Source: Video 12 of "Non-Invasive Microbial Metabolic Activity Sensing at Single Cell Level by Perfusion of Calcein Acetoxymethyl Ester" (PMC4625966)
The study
The authors grow wild-type Corynebacterium glutamicum (ATCC 13032) as single-layer microcolonies in 1 µm high microfluidic chambers at 30°C, perfuse them with calcein acetoxymethyl ester (CAM), and follow single cells by time-lapse microscopy under changing nutrients or antibiotics.

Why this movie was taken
It belongs to the nutrient-interruption experiments. The colony is first perfused with minimal medium containing 4% glucose (CGXII + 4% GLC), after about 4 h with medium lacking glucose and protocatechuate (CGXII - PCA), and at about 15 h with the first medium again; these times are for the experiment in general, and the exact switch times in this file are not stated. The label at the top names the medium. The image appears to be phase contrast (grey) overlaid with calcein fluorescence (blue). CAM becomes fluorescent when esterases inside the cell cleave it; the signal depends on calcein made and calcein leaving the cell. Usual frame interval 8 min; clock in hours, 0.1 to 27.8 h. Scale bar 10 µm.

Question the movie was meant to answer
How do growth, division and calcein signal of individual cells behave before, during and after carbon removal, and do all cells of the colony behave alike?

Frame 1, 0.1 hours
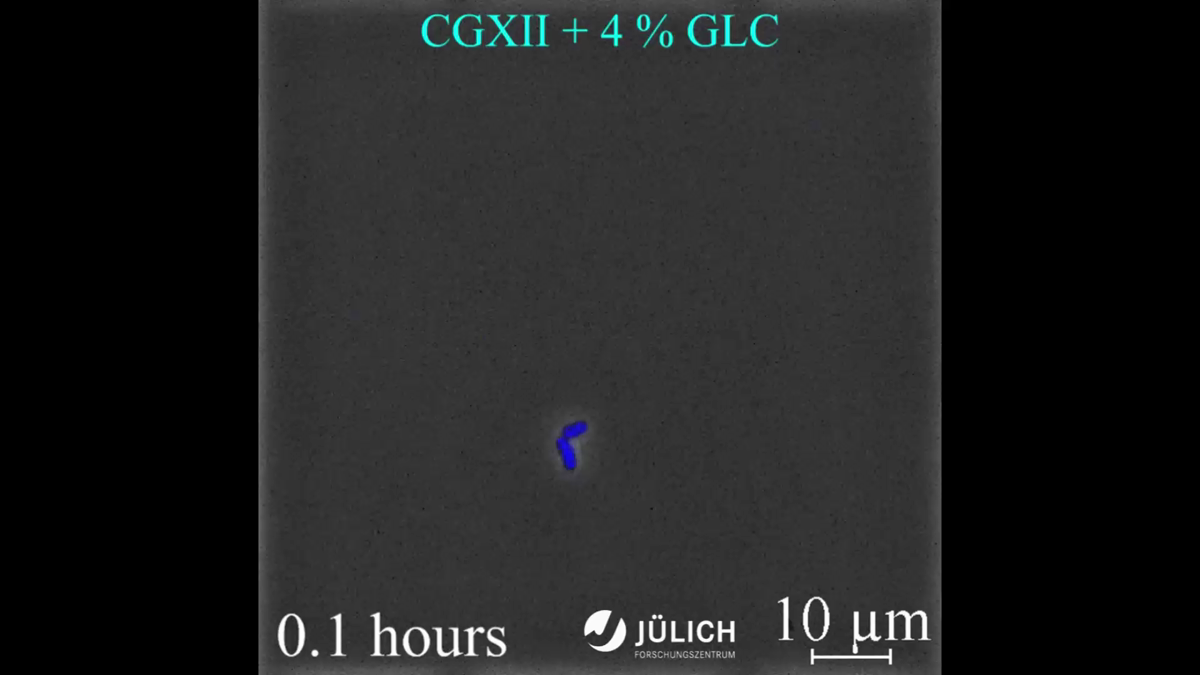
Two *Corynebacterium glutamicum* cells, joined at an angle end to end, are the founders of this colony, and both are metabolically competent: they take up CAM, cleave it with cytoplasmic esterases and hold enough calcein to fluoresce along their whole length. The signal is a balance, since calcein made depends on CAM entry and esterase activity, while calcein lost depends on export or leakage through the envelope. A bright cell therefore has an intact membrane and working esterases, but brightness alone does not measure growth rate. The lower cell, about 4 µm long, looks slightly brighter than its roughly 3 µm partner, so the pair may already differ in this balance.

The V shape fits the snapping division known in corynebacteria, in which daughters stay hinged by remaining wall after the septum splits; they are probably sisters, though the division itself was not filmed. In this species, new wall is inserted at the poles, fuelled here by glucose carbon and energy. The 1 µm chamber keeps descendants in a single layer, so lineages can be followed.

Removing glucose and protocatechuate will test whether growth, division and calcein retention fail together, and whether all cells recover. For now the cells are glucose-fed; one frame cannot show their growth rate.

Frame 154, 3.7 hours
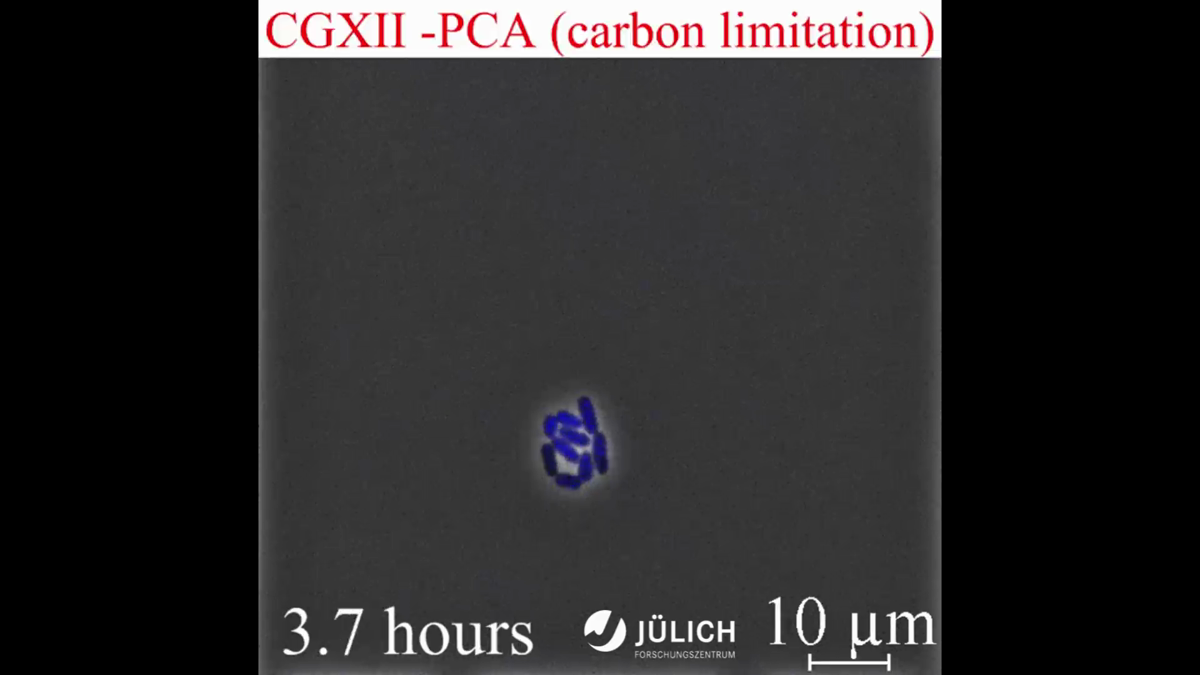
The founders turned glucose into envelope and biomass and went through just over two doublings: two cells became three by 1.1 h, four by 1.7 h and ten now. That is a doubling time of roughly 1.6 h by number and 1.7–2.0 h by cell area, because several divisions fell together near the end. The longer founder divided first, and new daughters repeatedly swung into V-shaped pairs, which supports snapping division and folds the clone into a compact cluster.

Calcein fell early and then held. Mean signal dropped by more than a third within about 0.6 h, most clearly in the upper founder, which barely lengthened, so dilution alone cannot explain it. After 1 h the mean stayed nearly level and total calcein rose with biomass, as expected if production balances loss. Growing cells of this species are known to keep a moderate signal because they partly export calcein [PMC5007472]; reduced CAM entry or cleavage could also lower it. The level is not fixed for a lineage: one daughter of the dim founder brightened again by 1.9 h, and siblings now range from a dark edge cell to brighter interior cells.

Carbon was withdrawn between 3.4 and 3.7 h, so nearly all this growth was glucose-fed. It is too early to attribute the brightness differences to starvation.

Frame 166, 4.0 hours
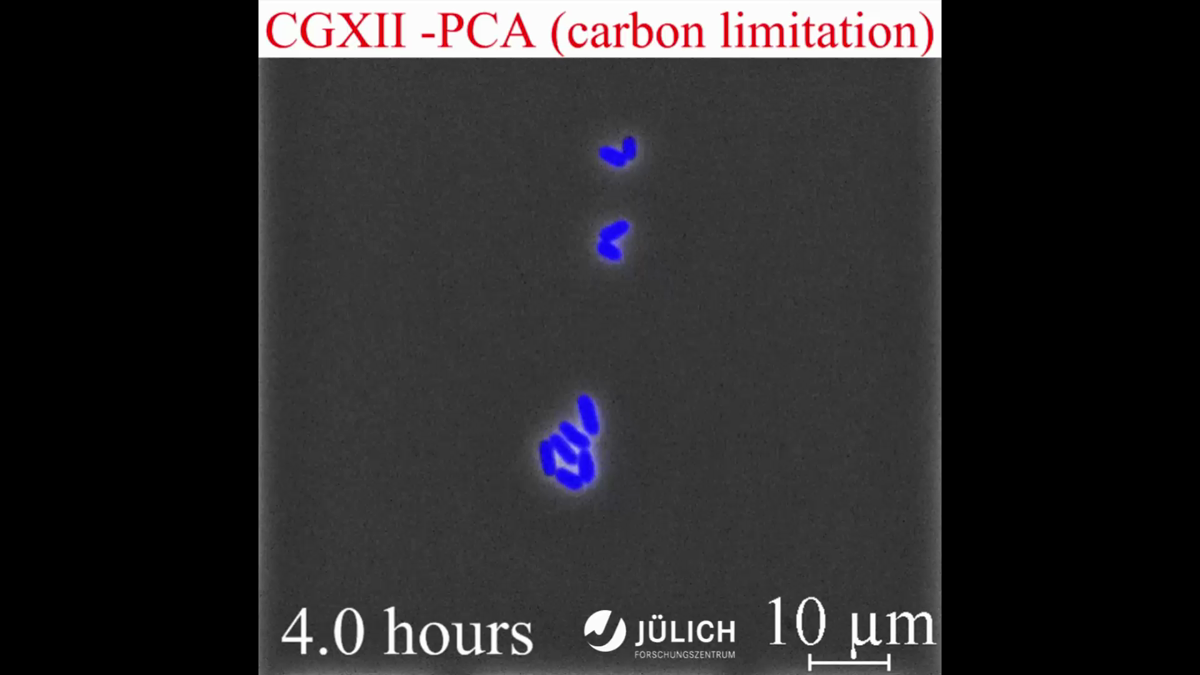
Carbon-starved cells now retain far more calcein. Mean signal nearly doubles by 3.9 h, although the edge cell stays dim, and then all ten cells, including that one, reach saturation by 4.0 h. Cell area and number barely change, so halted dilution cannot explain so fast a rise. Loss of energy-dependent calcein export as glucose runs out is the likely cause, with CAM cleavage continuing in intact cells. A second carbon-free recording brightens to saturation at the same stage. In the companion recording that kept glucose, the medium change also brightened the cells, but only partly, and they dimmed again within about an hour. Exchange of medium, perhaps with a pulse of fresh CAM, therefore probably adds to the first rise. A display change is not fully excluded, and saturation now hides differences between siblings.

Before the jump, two pairs left the cluster and settled roughly 25–35 µm from its centre. *C. glutamicum* is non-motile, so flow during the exchange, perhaps a pressure pulse, probably carried them. Each pair stayed hinged in a V, supporting a persistent wall link between sisters. Six cells plus these four show that the clone scattered without net division; a quarter of an hour is too short to prove growth arrest.

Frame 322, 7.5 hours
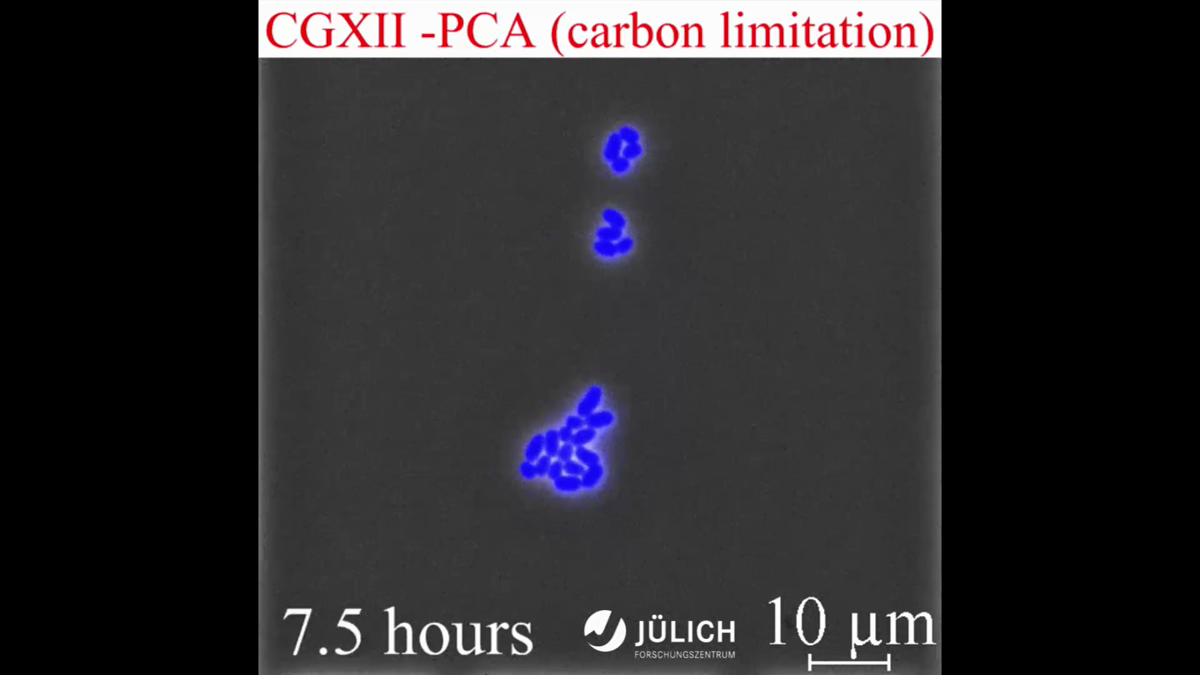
Carbon-starved cells stop growing for almost an hour and then resume slowly, dividing faster than they grow, so the clone undergoes reductive division. Total cell area stays flat until about 4.9 h and then rises by 40% by 7.5 h, while ten cells become roughly 23. Mean area per cell falls from about 4.8 to 2.9 µm², as rods mostly 3–5 µm long give way to rounder cells of about 2–3 µm. Nothing divides by 4.5 h. A cell at one edge of the cluster splits by 5.0 h and several neighbours soon after, both cells of the nearer detached pair by 5.7 h, and those of the farther pair at about 6.4 and 6.6 h. Timing therefore differs more between pairs than between sisters.

Cells with replicated chromosomes can complete septa; *C. glutamicum* remains at least diploid even when starved [PMC5461407]. The added area also needs carbon, probably from stored polymers, turnover of cell material or traces in the medium; swelling could add some.

Calcein stays saturated in every cell, daughters included, which fits intact membranes. The glow around the cells strengthens about threefold, so retained dye is probably still accumulating behind the saturation.

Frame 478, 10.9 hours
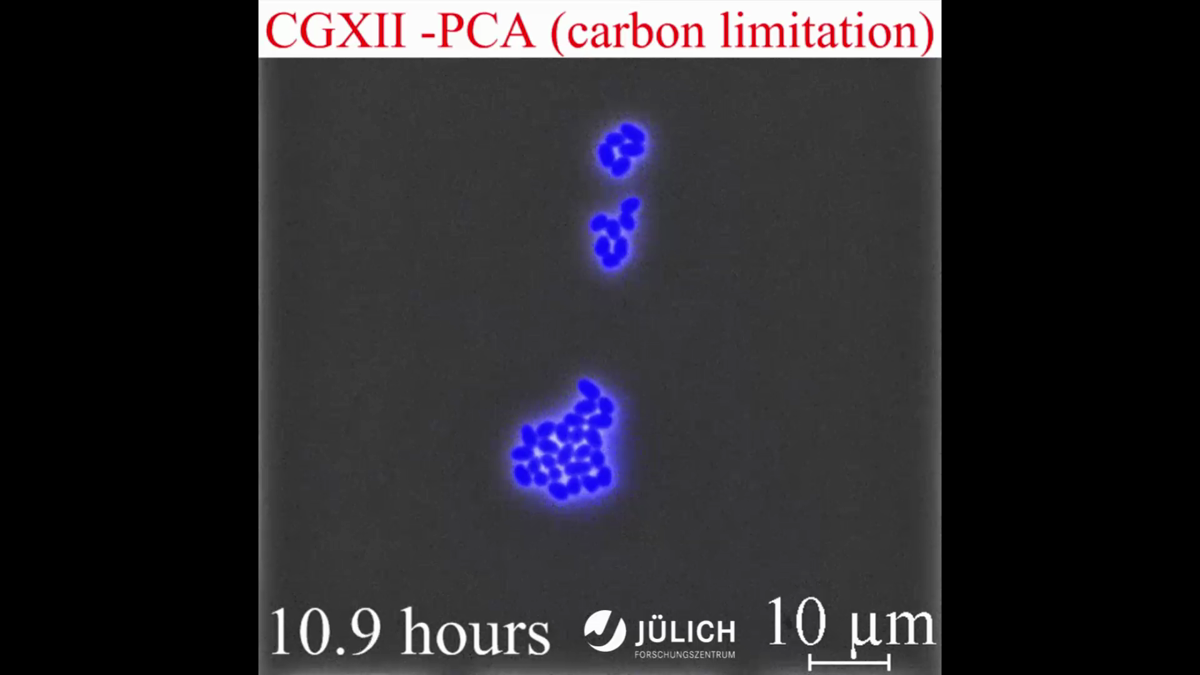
The starved clone keeps growing slowly and dividing faster than it grows, then slows sharply. Its roughly 23 cells become about 37 while total cell area rises by nearly 40%, so cells shrink only a little further, to about 2.5 µm² each, and are now stubby. Most splits in the main cluster occur by 8.0 h. Three of the four cells in the nearer detached group divide between 8.0 and 8.6 h, but only one in the farther group does, by 8.8 h, so even close relatives now differ. After about 10 h area rises only a few per cent and few cells divide.

Number has risen almost fourfold since 4.0 h while area has about doubled, so many lineages divided twice on one doubling of biomass. Several chromosome copies per cell may permit this. The doubling itself is hard to explain by septa already under way, and probably drew on reserves, recycled material or trace carbon. The slowdown suggests that this supply, or divisible cell length, was running out.

All cells stay saturated with calcein, arguing against widespread lysis. The surrounding glow strengthens about threefold, far more than cell area does, which suggests continued accumulation, though leaked dye could contribute.

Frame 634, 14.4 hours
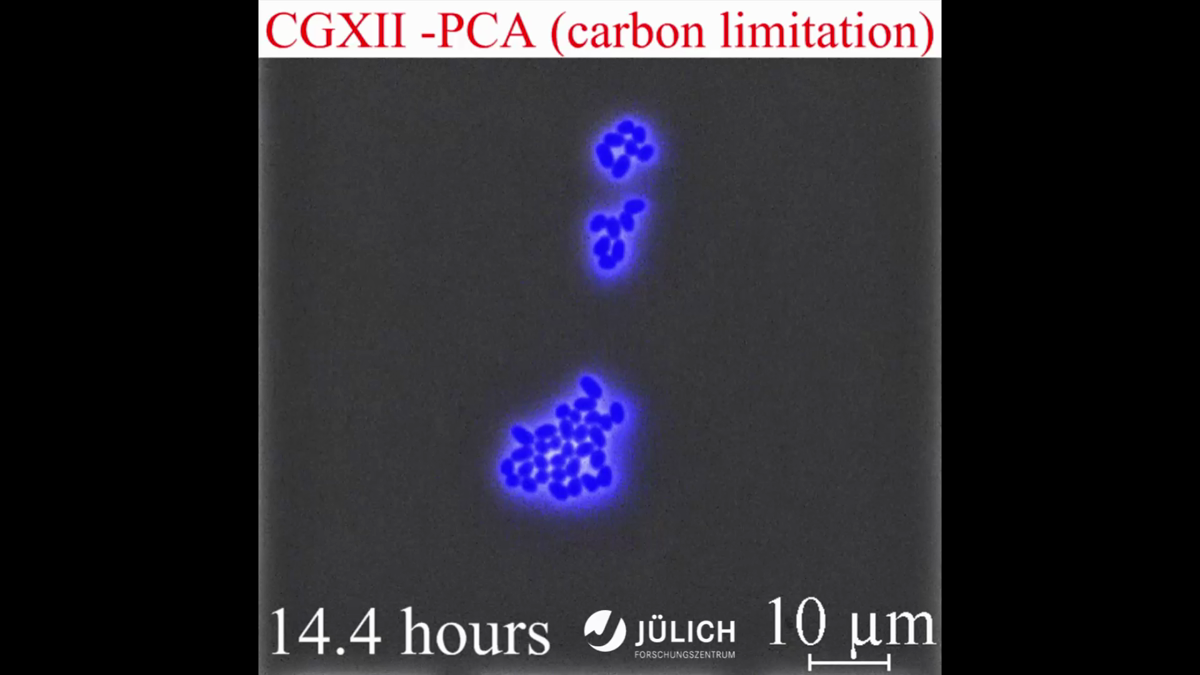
The starved clone is still dividing and growing, but only slowly: about 37 cells become roughly 45 in 3.5 h, while total cell area rises by about 13% and levels off near the end.

A pair of short, round daughters appears in the main cluster by 11.5 h. Two cells of the farther detached group split by about 12.0 h, and another divides at one edge of the main cluster by 12.7 h. A few more interior splits follow by 13.0 h and around 14.0 h, while the nearer group makes none. Both detached groups now hold seven cells, having reached that number hours apart, so these relatives differed in timing more than in total divisions. Leftover chromosome copies and slow use of reserves could explain this, as could trace carbon.

The main cluster spreads slightly as some stubby daughters swing apart. Every cell still holds saturated calcein, so there is no sign of lysis. The glow around the cells almost doubles, although they grow little, which points to further accumulation rather than a steady state, though leaked dye cannot be excluded.

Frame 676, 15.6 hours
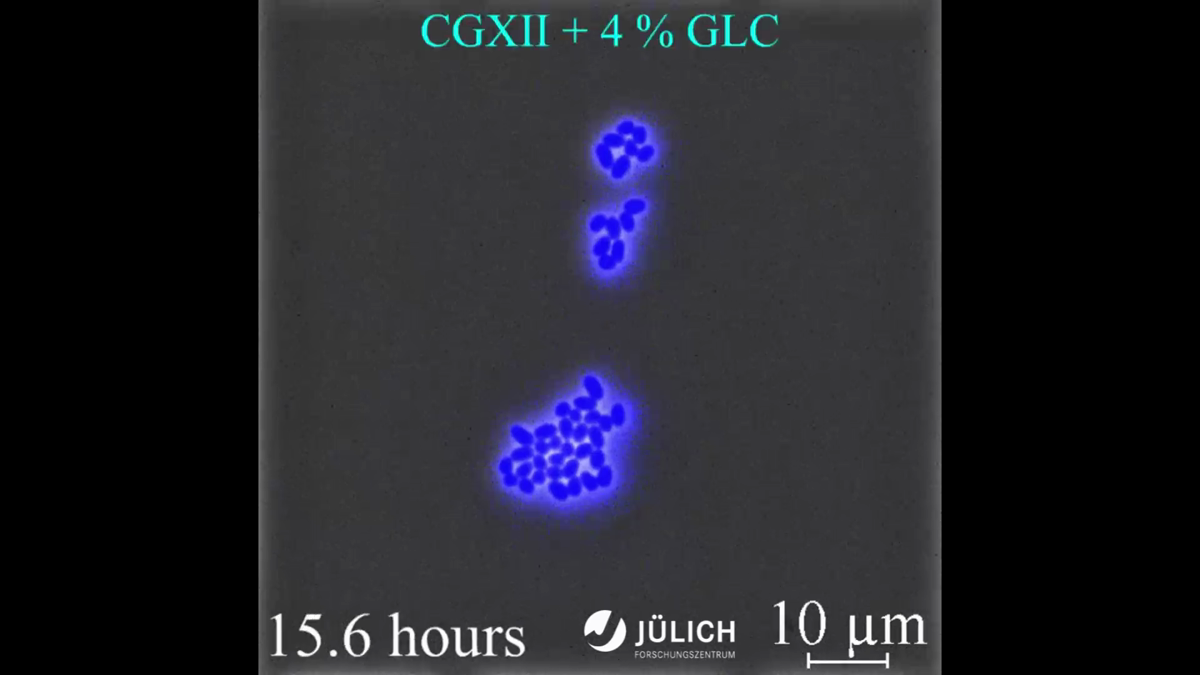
The clone has glucose again, but no cell visibly responds yet. The medium switched between 15.2 and 15.6 h, so the cells have had it for under half an hour. In the last starved hour division had essentially stopped: both detached groups stay at seven cells, and I see no clear new split in the main cluster, where stubby cells only shift slightly against each other without measurable lengthening.

Calcein remains saturated in every cell. If glucose-powered export keeps calcein low in growing cells, the signal should fall as energy recovers. Its persistence does not refute this, because the cells may have only just been reached by glucose, must clear a large store, and could lose much dye before dropping below saturation. *C. glutamicum* takes up glucose mainly through a phosphotransferase system; after eleven hours or more of starvation, the cells probably also need to rebuild ATP, precursors and ribosomes before elongating. Intact-looking, dye-retaining cells suggest survival, but only renewed growth will show which can recover.

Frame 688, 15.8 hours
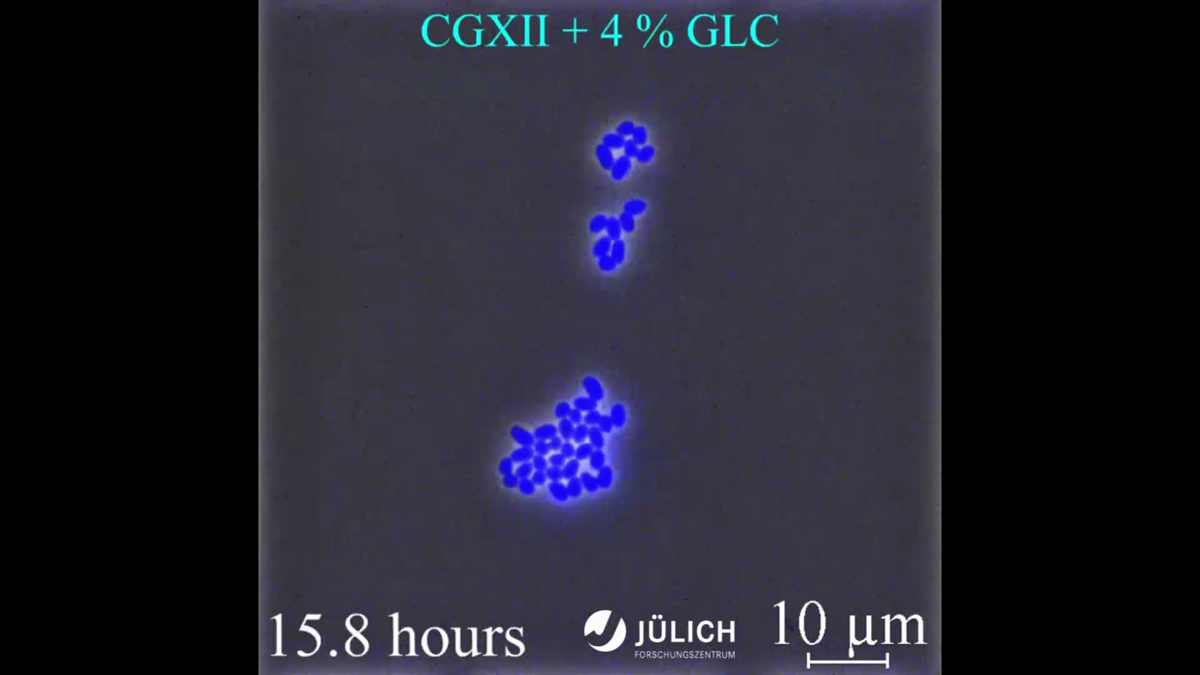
The refed cells begin losing calcein within minutes, the first sign that glucose is reaching their metabolism. The glow around all three groups, which grew through starvation, collapses between 15.6 and 15.8 h; above the new background, little more than a third of it remains. Most cell bodies remain saturated, but a few at one margin of the main cluster now look duller. If the glow is mostly light spreading from very bright cells, its collapse reveals falling calcein that the saturated bodies still hide.

Cell area and number stay constant, so growth dilution cannot explain the loss. Re-energized export is the likely cause, mirroring the rise when carbon was withdrawn and preceding visible growth; reduced CAM supply or cleavage could contribute, as could washout of leaked dye. The surrounding medium brightens evenly across the chamber while the glow falls. One simple change of imaging gain cannot do both, whereas exported calcein would, although fresh medium may carry some fluorescent dye. A second carbon-interrupted colony shows the same collapse and the same brightening at refeeding, so the response is reproducible.

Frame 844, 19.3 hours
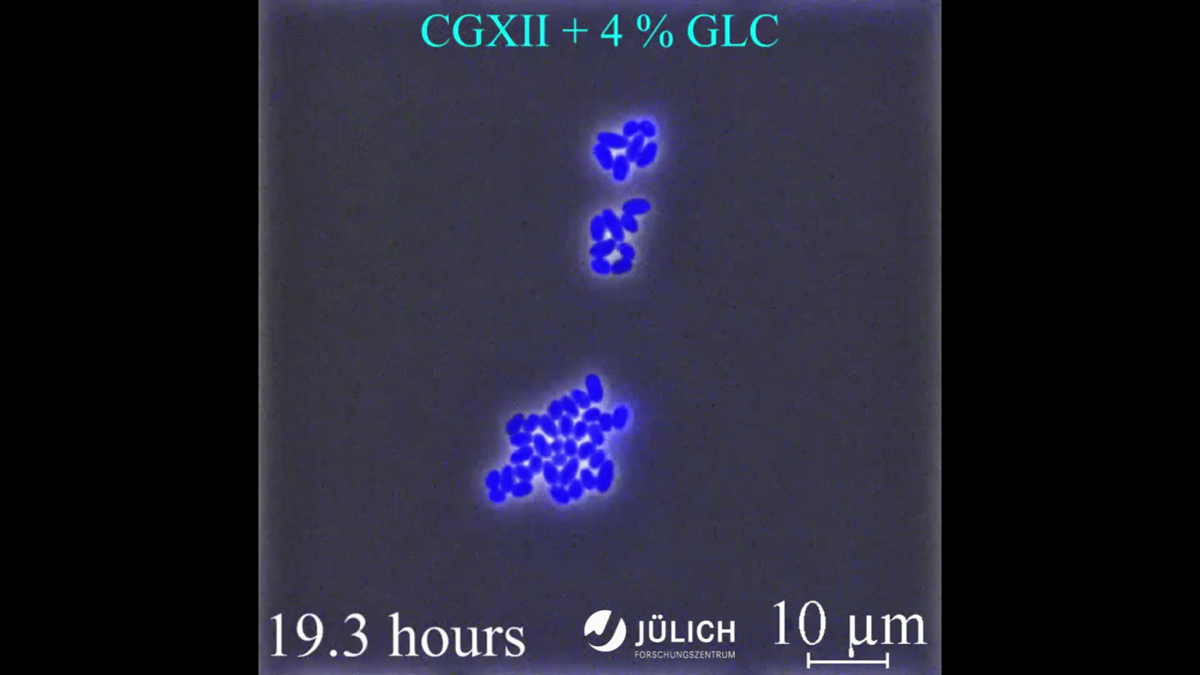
The refed clone is waking slowly and unevenly: total cell area rises by about a fifth in 3.5 h, but division remains rare, with about 45 cells becoming 48. The earliest split is at the upper-left margin of the main cluster, where a dulled cell snaps into two by 16.4 h; a neighbour on that side follows by 17.5 h. The nearer group gains an eighth cell when one at its margin dims by 18.1 h and splits into a V by 18.4 h. The farther group stays at seven cells, several visibly longer. In the main cluster a lower-margin cell lengthens while many small interior cells hardly change. Other marginal cells swing outward by 16.2 h without dividing.

This lag, against a doubling time below 2 h before starvation, probably reflects rebuilding of ATP, ribosomes and wall precursors. Stubby cells must also regain length before dividing.

Two of the three early dividers dimmed before they split, so re-energized export may mark early recovery, although thinning at the septum could contribute. Most cells remain saturated, yet the glow recovers only slightly and stays well below half its starved level. The clone therefore probably carries much less calcein than at 15.2 h, and elongation resumes before most cell bodies visibly clear.

